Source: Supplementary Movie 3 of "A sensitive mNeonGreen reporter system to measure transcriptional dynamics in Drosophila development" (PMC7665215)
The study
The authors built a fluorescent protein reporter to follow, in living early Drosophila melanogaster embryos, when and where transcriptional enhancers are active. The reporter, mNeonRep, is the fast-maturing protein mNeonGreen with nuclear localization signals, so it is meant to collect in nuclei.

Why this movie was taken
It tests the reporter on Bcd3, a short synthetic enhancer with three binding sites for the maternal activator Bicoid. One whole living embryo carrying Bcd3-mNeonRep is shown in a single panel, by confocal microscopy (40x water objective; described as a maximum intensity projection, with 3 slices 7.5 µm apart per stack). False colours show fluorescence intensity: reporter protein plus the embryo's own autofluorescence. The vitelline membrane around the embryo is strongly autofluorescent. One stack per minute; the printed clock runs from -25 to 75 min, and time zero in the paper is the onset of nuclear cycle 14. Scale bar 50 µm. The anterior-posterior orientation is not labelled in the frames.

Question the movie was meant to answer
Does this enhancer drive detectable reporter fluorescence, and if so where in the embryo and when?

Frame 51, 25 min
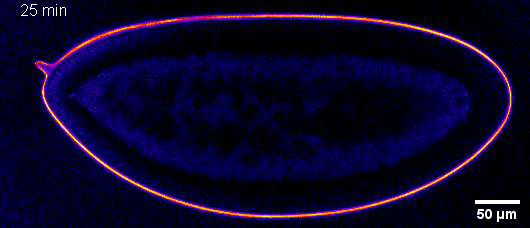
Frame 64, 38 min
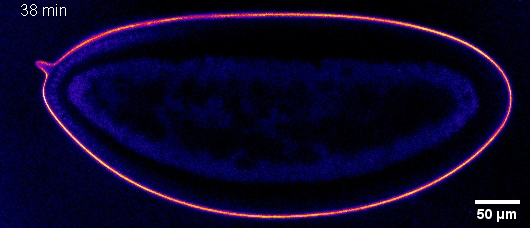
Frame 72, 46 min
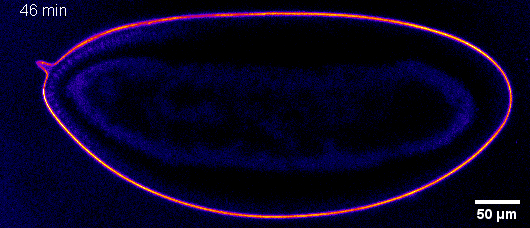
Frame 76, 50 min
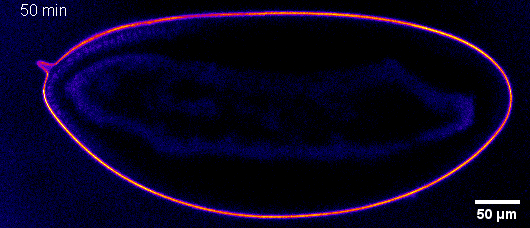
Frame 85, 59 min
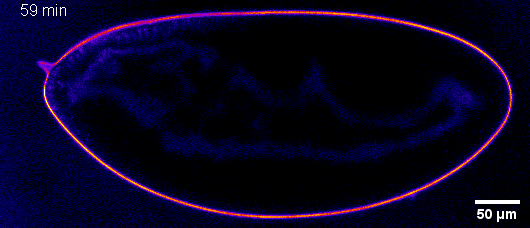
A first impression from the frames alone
Reporter falls first where Bicoid should be highest, and the peak shifts back from the tip. Signal beside the micropyle and at the tip stops rising at about 25-29 min and is near background by 59 min, while nuclei behind keep brightening until about 35 min and persist. A simple Bicoid threshold would keep the tip strongest. Torso signalling at the pole, reported elsewhere to dampen Bicoid-driven expression, is a candidate. If it acts on Bcd3, the effect would work through Bicoid sites alone. A nuclear protein must also be degraded, diluted, bleached or moved out of plane to fade, so repressed transcription alone is insufficient.

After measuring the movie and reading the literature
Weak Bicoid reporter levels off first at tip
In one fly embryo, signal from a weak synthetic gene switch driven by Bicoid levels off first at the front tip and its peak moves slightly backwards, a trend the source paper already plots, but whether single tip nuclei really lose reporter earlier is not shown.

Two tests this finding needs could not be run: following single tip nuclei in 3D, and imaging Bcd3 in embryos lacking Torso. The nearest substitute for the first went against an early fade: contrast of nuclei beside the micropyle grew from 3.2 at 26 min to 6.5 at 46 min, as it did further back (noisy).

What is seen, in the one Bcd3 movie that can be used, is an order in the average cortical signal. On the dorsal side bands peak at 27-28 min (0-6% of egg length), 33 min (6-10%), 43-44 min (10-20%) and after 50 min beyond 20%. The maximum moves from about 1% to 12%. A second tracker agrees. Signal is near baseline by 59 min only at 0-2%; beside the micropyle about half remains. The decline is about 30% of a signal of about 10 display units.

Before 40 min the tips of the hb_ant and Kr_CD2 embryos brighten while the Bcd3 tip dims. That argues against geometry alone, though strong production could hide a small loss. After 46 min the controls are mixed: hb_ant at 0-2% loses 40%, Kr_CD2 at 2-6% loses 36%, but Kr_CD2 at 0-4% does not fall. Tissue movement is thus a likely, not demonstrated, cause of the late fade. Bleaching was tested by the authors and is small.

A tip-first stop of transcription itself is seen in one hb_ant MS2 embryo. Spots within 30 um of the visible tip drop from 84.6 to 0 per 10^4 um2 in 25 min, while at 90-120 um they go 134, 169, 136. Activity then ends there too, reaching 46 by 40 min. For Bcd3 the stop is inferred from protein.

The source paper already plots the trend. Supplementary Fig. 9 has an off-tip maximum in 3 of 3 Bcd3 embryos and a clear early front plateau in 2 of 3; Fig. 2g marks the maximum, and the text gives a peak near 10% and earlier saturation than hb_ant. Those curves are also band averages, so they share the geometry weakness. Supplementary Figs 10 and 11 were read by legend only.

An earlier stop at the tip is the best reading, about 0.65. The cause is untested. Torso is a candidate from established genetics; fast hb shutdown in cycle 14 by an unknown mechanism is also reported (PMC3639989). What would be new, that three Bicoid sites suffice, is neither shown nor excluded. The finding is ordinary and largely already plotted.

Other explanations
1. Geometry, nuclear elongation, depth or background alone explain the early tip decline in band mean (about 0.25). For: nuclear contrast does not fall early; loss exceeds protein turnover. Against: tip bands in hb_ant (72.6 -> 94.8) and Kr_CD2 (48.7 -> 99.6) rise at 25-40 min, although their strong production could hide a loss of this size.
2. Gastrulation movement as main cause of the fade after 46 min (about 0.6). For: hb_ant AP 0-2% falls 94.8 -> 57.2 (40-59 min); Kr_CD2 AP 2-6% falls 136.7 -> 87.4 (45-59). Against: hb_ant AP 1-3% falls only 93.0 -> 74.3; Kr_CD2 AP 0-1% is unchanged (99.6 -> 98.9) and AP 1-4% does not fall (106.7 -> 109.8); bands further back fall as well. So the controls are mixed.
3. Photobleaching (<0.05 as main cause). Against: mNeonGreen bleaching was negligible in the authors' tests and the loss is position-dependent. For: autofluorescence does bleach and could add 1-2 units (inference).
4. Membrane spill-over or yolk granules (about 0.1; mainly AP 0-2%). For: granule and yolk under the tip. Against: dorsal AP 3-10% keeps the order.
5. A repressor other than Torso, or a general cycle-14 shutdown (comparable with Torso; cannot be separated). For: hb P2 shuts down with Bicoid largely intact. Against: reported as position-independent in its plateau, which does not cover the tip.
6. One common stop time under a simple Bicoid threshold (about 0.1): opposed by checks.

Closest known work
Nearest, opened: PMC7665215 (the source): same enhancer, three embryos; plots off-tip maximum and earlier front plateau. Left as new: only the extreme tip (0-5% AP) and the time after 45 min, both confounded here.
PMC3639989 (opened, passages): nascent hb P2 transcription shuts down fast in cycle 14A with Bicoid largely intact; differs in being fixed, native promoter, and position-independent in the plateau region.
PMC8975551 (opened, passages): MS2 reporters with 6, 9, 12 Bicoid sites; fields start at 15-20% EL, cycles up to 13 in the passages read, so no tip in cycle 14.
PMC5515579 (opened, passages): optogenetic timing of Bicoid; no synthetic reporter at the tip.
PMC4532966 (opened, passages): live hb enhancers; passages found do not treat the tip.
Recalled, not opened, leads only: Ronchi 1993 and Janody 2000-2001 on Torso down-regulating Bicoid-driven reporters at the anterior pole.

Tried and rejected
The first contour locked onto bright nuclei in hb_ant and Kr_CD2; their rows in a check were discarded and replaced by a check. Peak-over-depth values were rejected at the tip because the maximum sits at 5 px, in the membrane tail; for the record AP 0-2% rises there to 27.3 at about 50 min, which also speaks against an early fade. Blob contrast is too noisy to time single nuclei, but it went against my reading and is reported as such. Bcd3 MS2 spots appear from about 25 min, more than 90 um from the frame edge (up to 249 per 5 frames); threshold near noise, tip cropped, so no claim made. My first draft said 'three embryos' plateau early and 'the tip falls in those embryos too'; both were too broad and are corrected here.

